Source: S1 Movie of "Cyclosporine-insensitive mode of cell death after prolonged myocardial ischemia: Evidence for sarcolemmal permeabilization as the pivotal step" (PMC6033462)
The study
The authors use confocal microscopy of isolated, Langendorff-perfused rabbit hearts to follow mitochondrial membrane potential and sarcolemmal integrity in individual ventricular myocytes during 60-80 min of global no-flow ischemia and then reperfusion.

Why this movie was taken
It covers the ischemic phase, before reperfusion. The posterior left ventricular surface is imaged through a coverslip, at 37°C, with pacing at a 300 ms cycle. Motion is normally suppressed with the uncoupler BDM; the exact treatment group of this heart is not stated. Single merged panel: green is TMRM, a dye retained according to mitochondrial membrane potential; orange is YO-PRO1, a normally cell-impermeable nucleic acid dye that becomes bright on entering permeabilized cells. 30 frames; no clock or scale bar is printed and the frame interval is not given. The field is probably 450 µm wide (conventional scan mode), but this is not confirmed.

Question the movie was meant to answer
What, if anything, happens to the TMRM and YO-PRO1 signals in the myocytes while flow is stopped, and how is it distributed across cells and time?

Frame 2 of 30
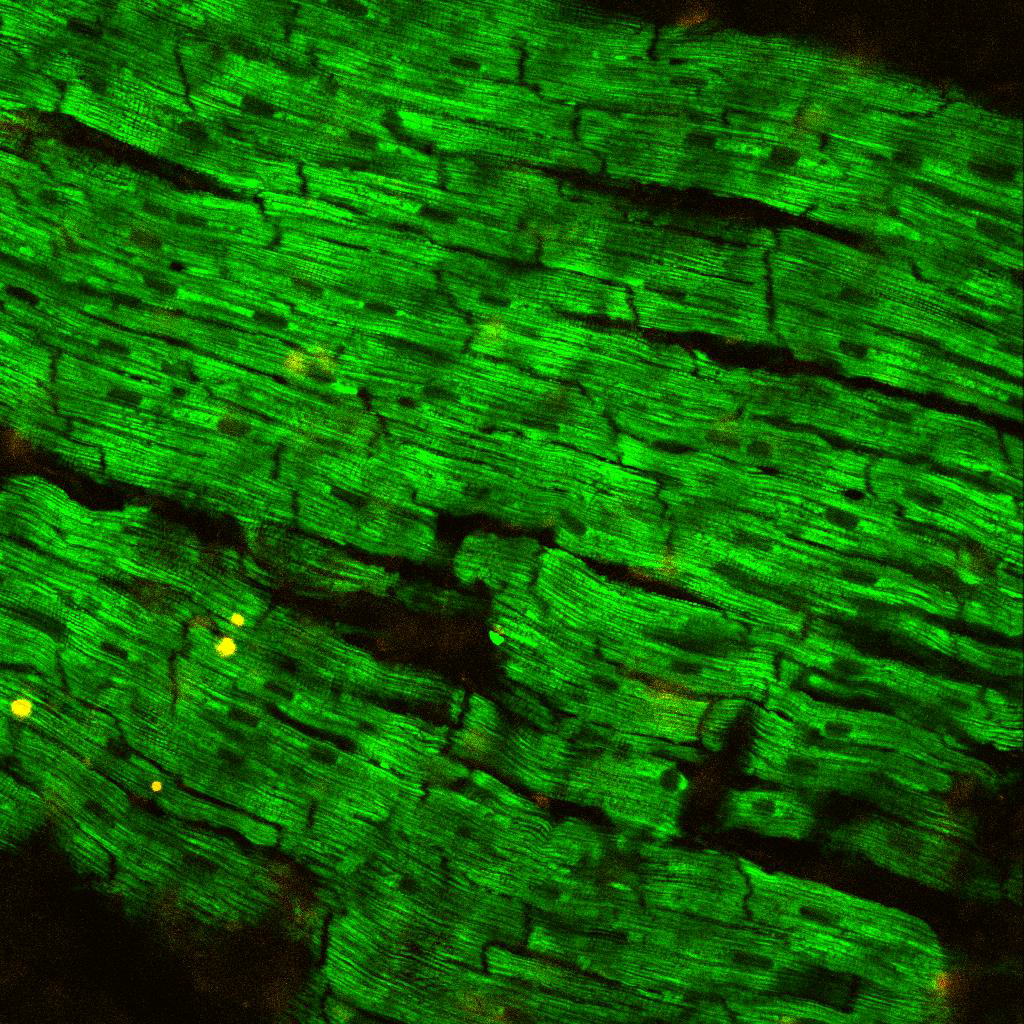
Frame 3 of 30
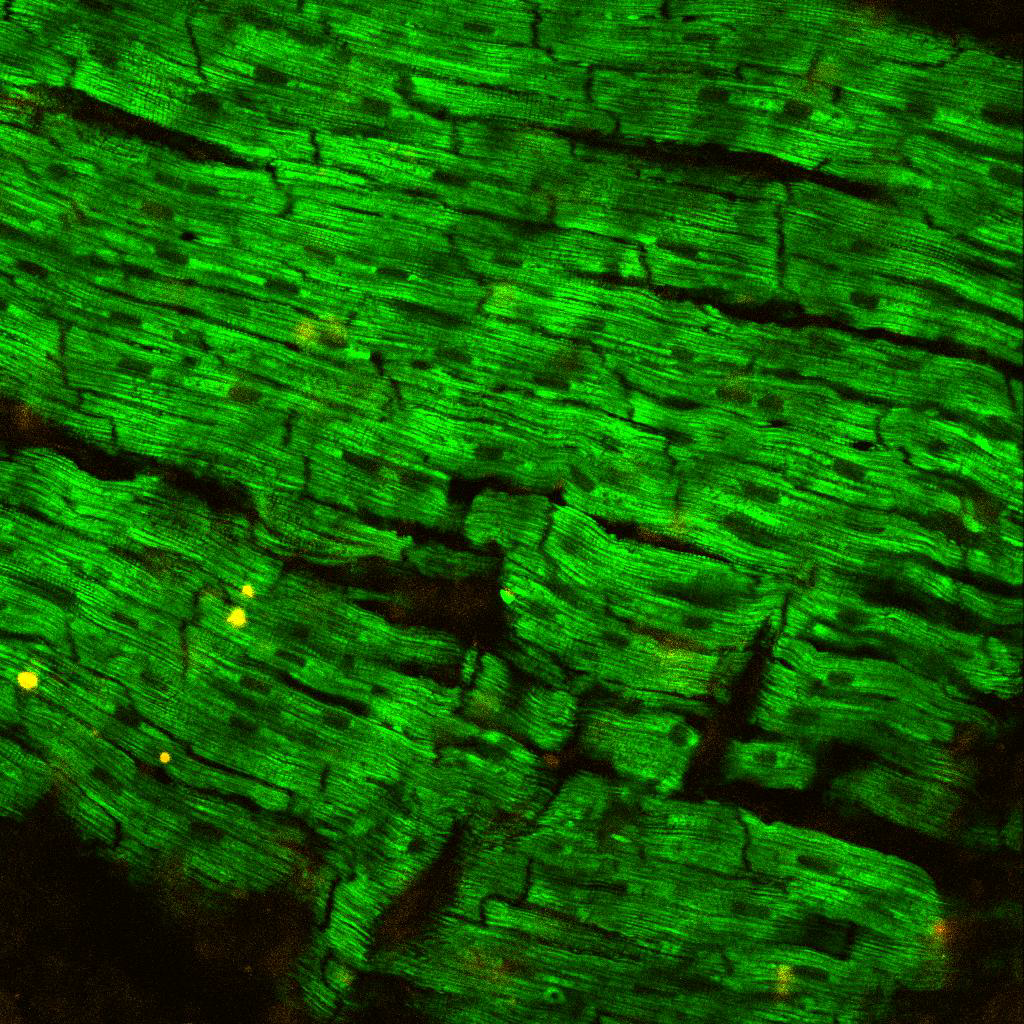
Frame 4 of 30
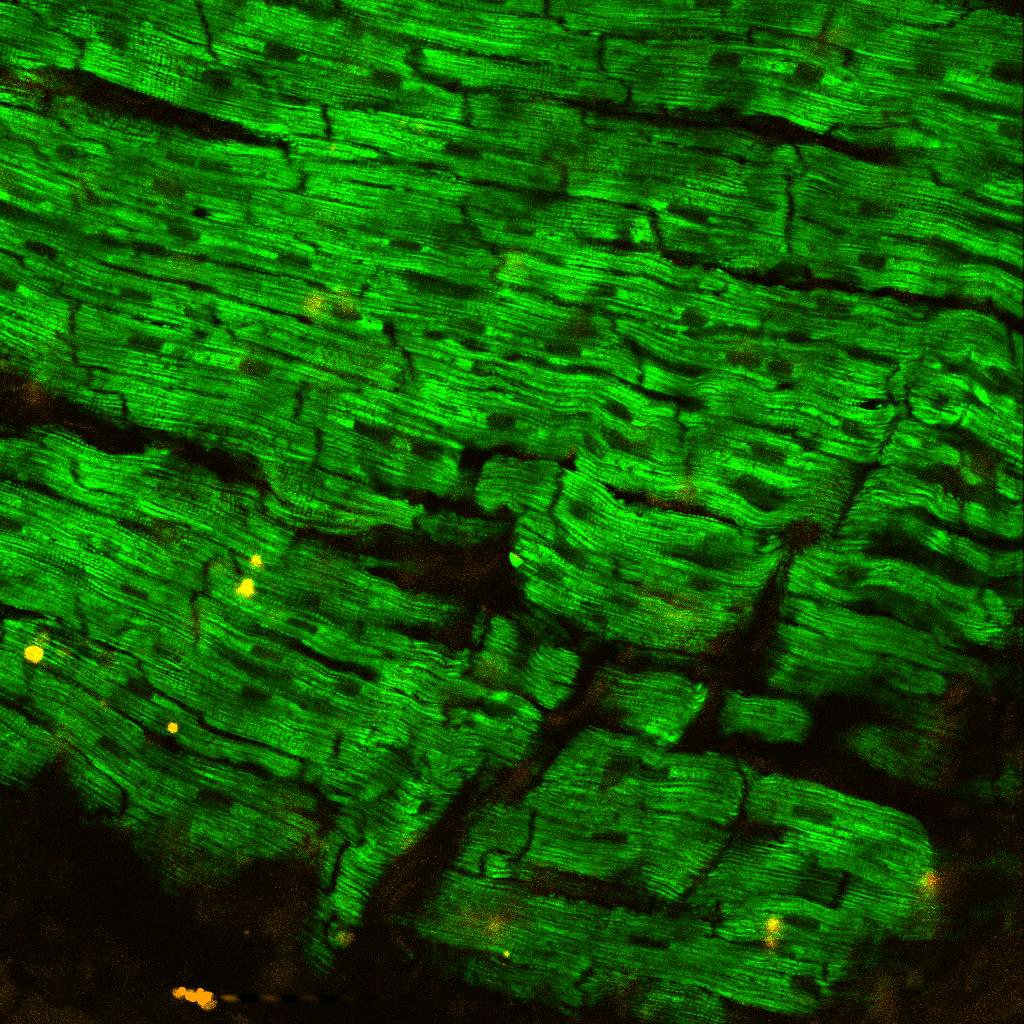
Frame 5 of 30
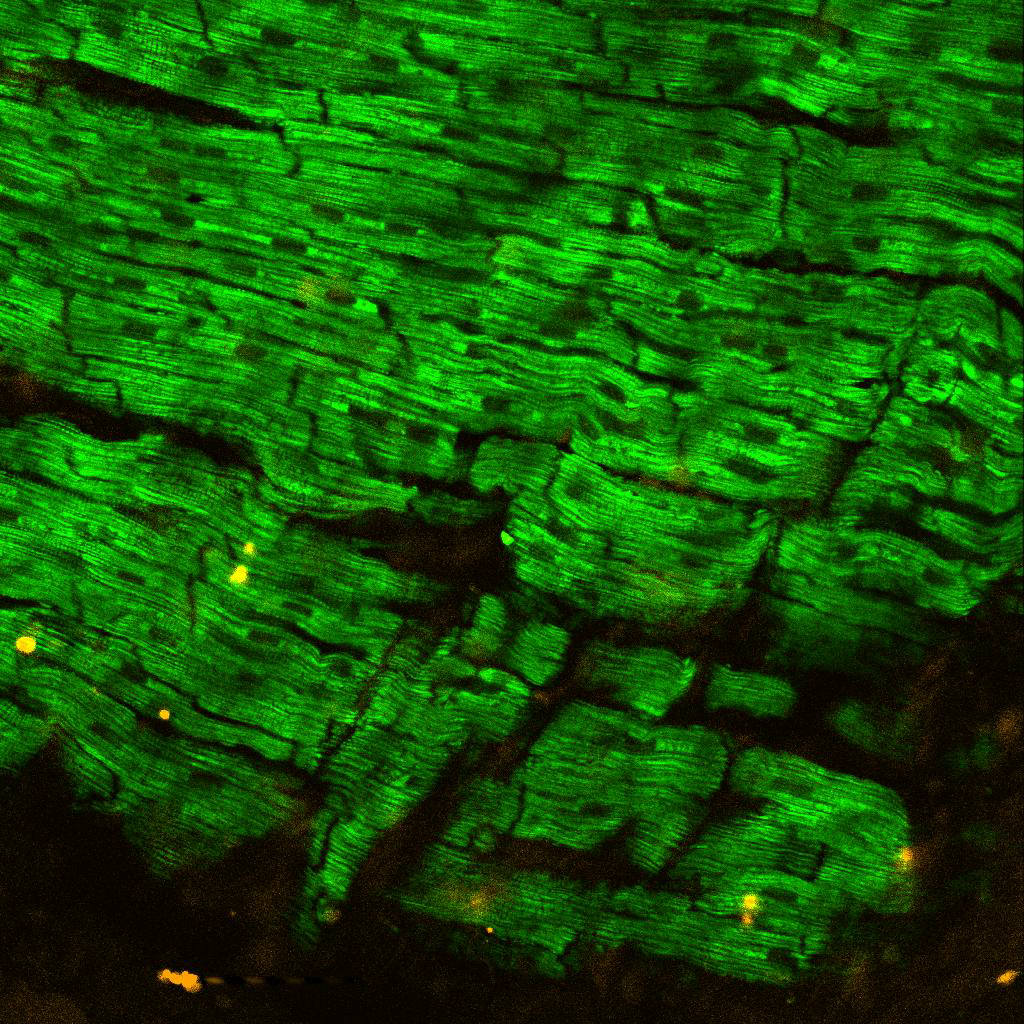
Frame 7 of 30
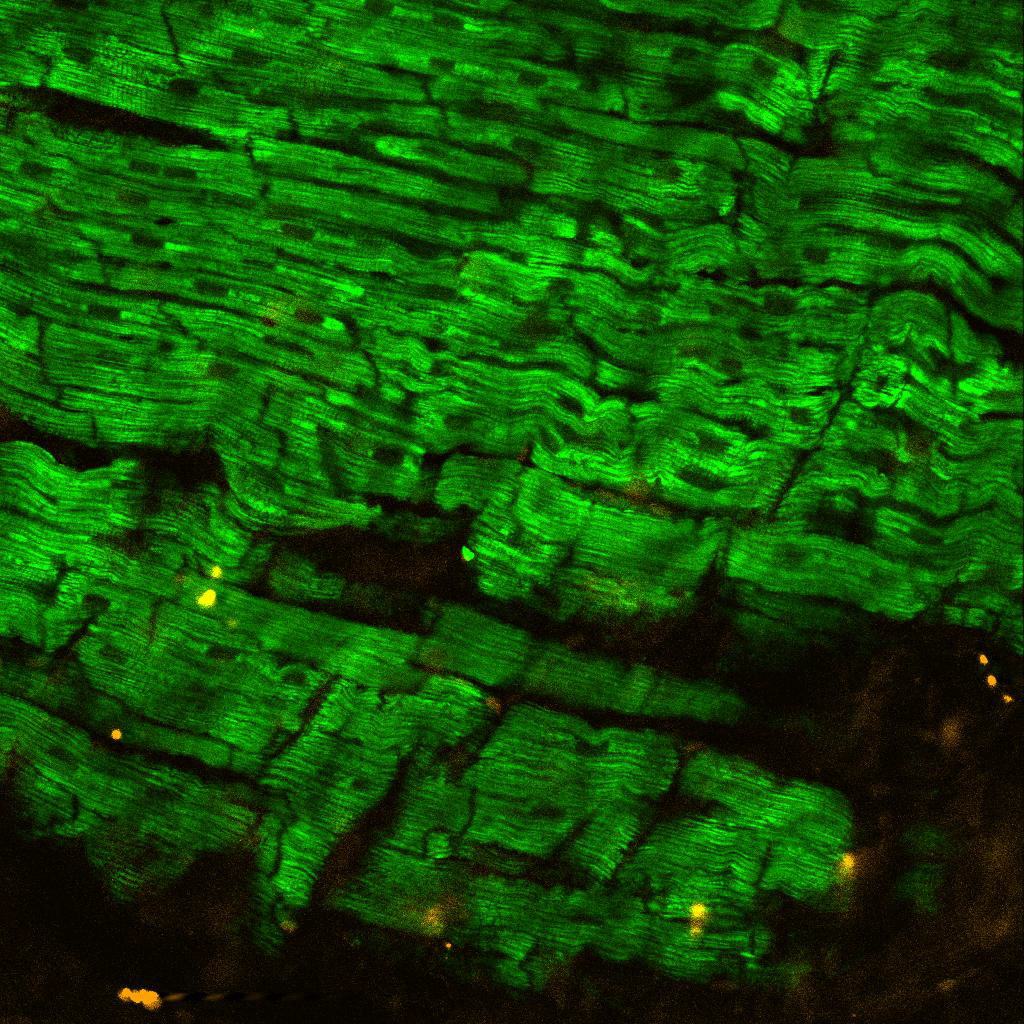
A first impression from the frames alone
A surface myocyte layer buckles over muscle that stays straight and has shorter sarcomeres. Seen: tissue landmarks approach along the fibres while surface mitochondrial rows become wavy and then crumpled. The section later shows straight rows between landmarks that have not spread apart. The notes measured a repeat just under 2 µm in wavy cells and about 1.7 µm in straight ones, assuming a 450 µm field. Inference: deeper muscle shortened actively and compressed a superficial layer that did not contract, so contracture differed by layer within probably a few cell depths. Oxygen reaching the surface from outside, or a different local ATP supply, might spare that layer, but this is a guess. The background does not mention a passive surface layer, and a surface-only optical assay would misread its mechanics.

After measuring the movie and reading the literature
Buckled ischemic heart cells straighten without being stretched
In one heart with blood flow stopped, the imaged surface shortened by about 12 percent, many muscle cells were squeezed into waves and then went straight again without being pulled apart; over most of the field they appear to be the same cells, so they may have shortened late themselves, but that shortening could not be measured directly.

What is missing comes first. The direct test of my reading, a shorter sarcomere repeat after straightening, did not support it: event-aligned windows read 1.84, 1.87, 1.96 and then 1.53 um with wide intervals, and late whole-field values of 1.87-1.91 um are not real peaks. There is no z-stack, force or ATP record. Active shortening is therefore inferred.

What is seen, in one heart: during no-flow ischemia the tissue shortens along its fibres to 0.885 of its starting length by frame 12, then stops. As it shortens, mitochondrial rows become wavy and crumpled; median row-angle spread rises from 10.5 to 17.4 degrees by frame 7 and then falls. Of 349 tracked windows, 151 straighten abruptly, 89 of them in frames 8 or 9. Local length changes by only -0.2% at that step, after several frames of 1-3% compression, so nothing is stretched back.

The first reader proposed a passive surface layer over different, straight cells. Over most of the field the straight cells appear to be the wavy ones. Nuclei and discs can be followed by eye. In the upper strand 24 of 24 windows correlate at 0.73-0.94 across the change, above rotated templates. In straightening windows about 120 of 209 dark landmarks are re-found, against 6-7% by chance and a similar 56-66% elsewhere; the prediction uses the same images, so this is supportive rather than independent. In the lower-left clefts the test fails: 9 of 51 lower-strand windows fall below 0.65, 4 no better than rotated. New tissue may appear there.

My preferred explanation, at 0.6, is asynchronous contracture: other muscle shortens first and squeezes cells that are still slack; these then shorten and take up the slack. Row contour relative to chord falls from 1.105 to 1.054 at the step, though the windows were selected for straightening. Folding out of the plane (0.2) would also fit, especially given the sarcomere result. Rigor, and whether deeper or lateral muscle pulled first, are untested.

The other four movies do not show ischemia. The passages read in the paper report only loss of mitochondrial potential; S3 Fig C appears to show this heart with crumpled cells unremarked. Wavy fibres from contraction are known from histology; what is left as new is the live buckling-then-straightening sequence. Geometry might add to the paper's spectral polarisation index, but flat windows lose the repeat too, so it cannot be the whole cause.

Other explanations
1) Rows flatten out of plane (folds turn into depth, or pressing on the coverslip) without cell shortening: 0.2. For: no reliable sarcomere shortening, single focal plane, weaker row contrast. Against: nuclei and discs stay in section. Needs a z-stack; cannot be run. 
2) First reader's model, a passive surface layer over different straight cells: 0.1. For: compression precedes straightening, and 4 of 51 lower-strand windows match no better than a rotated template. Against: same landmarks elsewhere. A rotated template is a modest control, since two layers could share strand edges. 
3) Focal drift or new tissue entering the plane: 0.08, mainly the lower-left clefts. Bleaching cannot change row geometry. 
4) Re-extension: 0.02. Landmarks never spread.

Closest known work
Nearest opened: PMC12325465 (passages), a review describing wavy fibres as a histological sign in infarcts, often in regions of hypercontracture and also just after brief ischemia, attributed to contraction and stretch; it covers ischemic contracture and spread of contracture between cells. Same: waviness tied to muscle contraction. Left as new: a live sequence, in one heart, of myocytes buckling and then straightening at constant landmark distance during no-flow ischemia. Bouchardy & Majno 1974 (PMC1910768): cited in that review, tried, not in the open collection, unread. PMC6312496 (listing only): rabbit mitochondria deform across slack and contracture. PMC3526796 (listing only): fibre reorientation in contracture by MRI. Variable rigor onset between isolated anoxic myocytes is from memory; no open paper found. Searches 25-26, 28-32, 37 found no live report; they match titles and abstracts only.

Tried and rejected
A peak-SNR sarcomere detector found nothing even in frame 1: insensitive, discarded; the cone-averaged spectrum sees the frame 1 repeat at 1.98 um. A first 1->2 match hit its search limit, redone. Checks gave no result. Sarcomere length after straightening could not be fixed by region or aligned spectra, and did not show the shortening I expected. Layer replacement was tested by patch and blob matching: rejected for the upper strand, unresolved for the lower-left clefts.

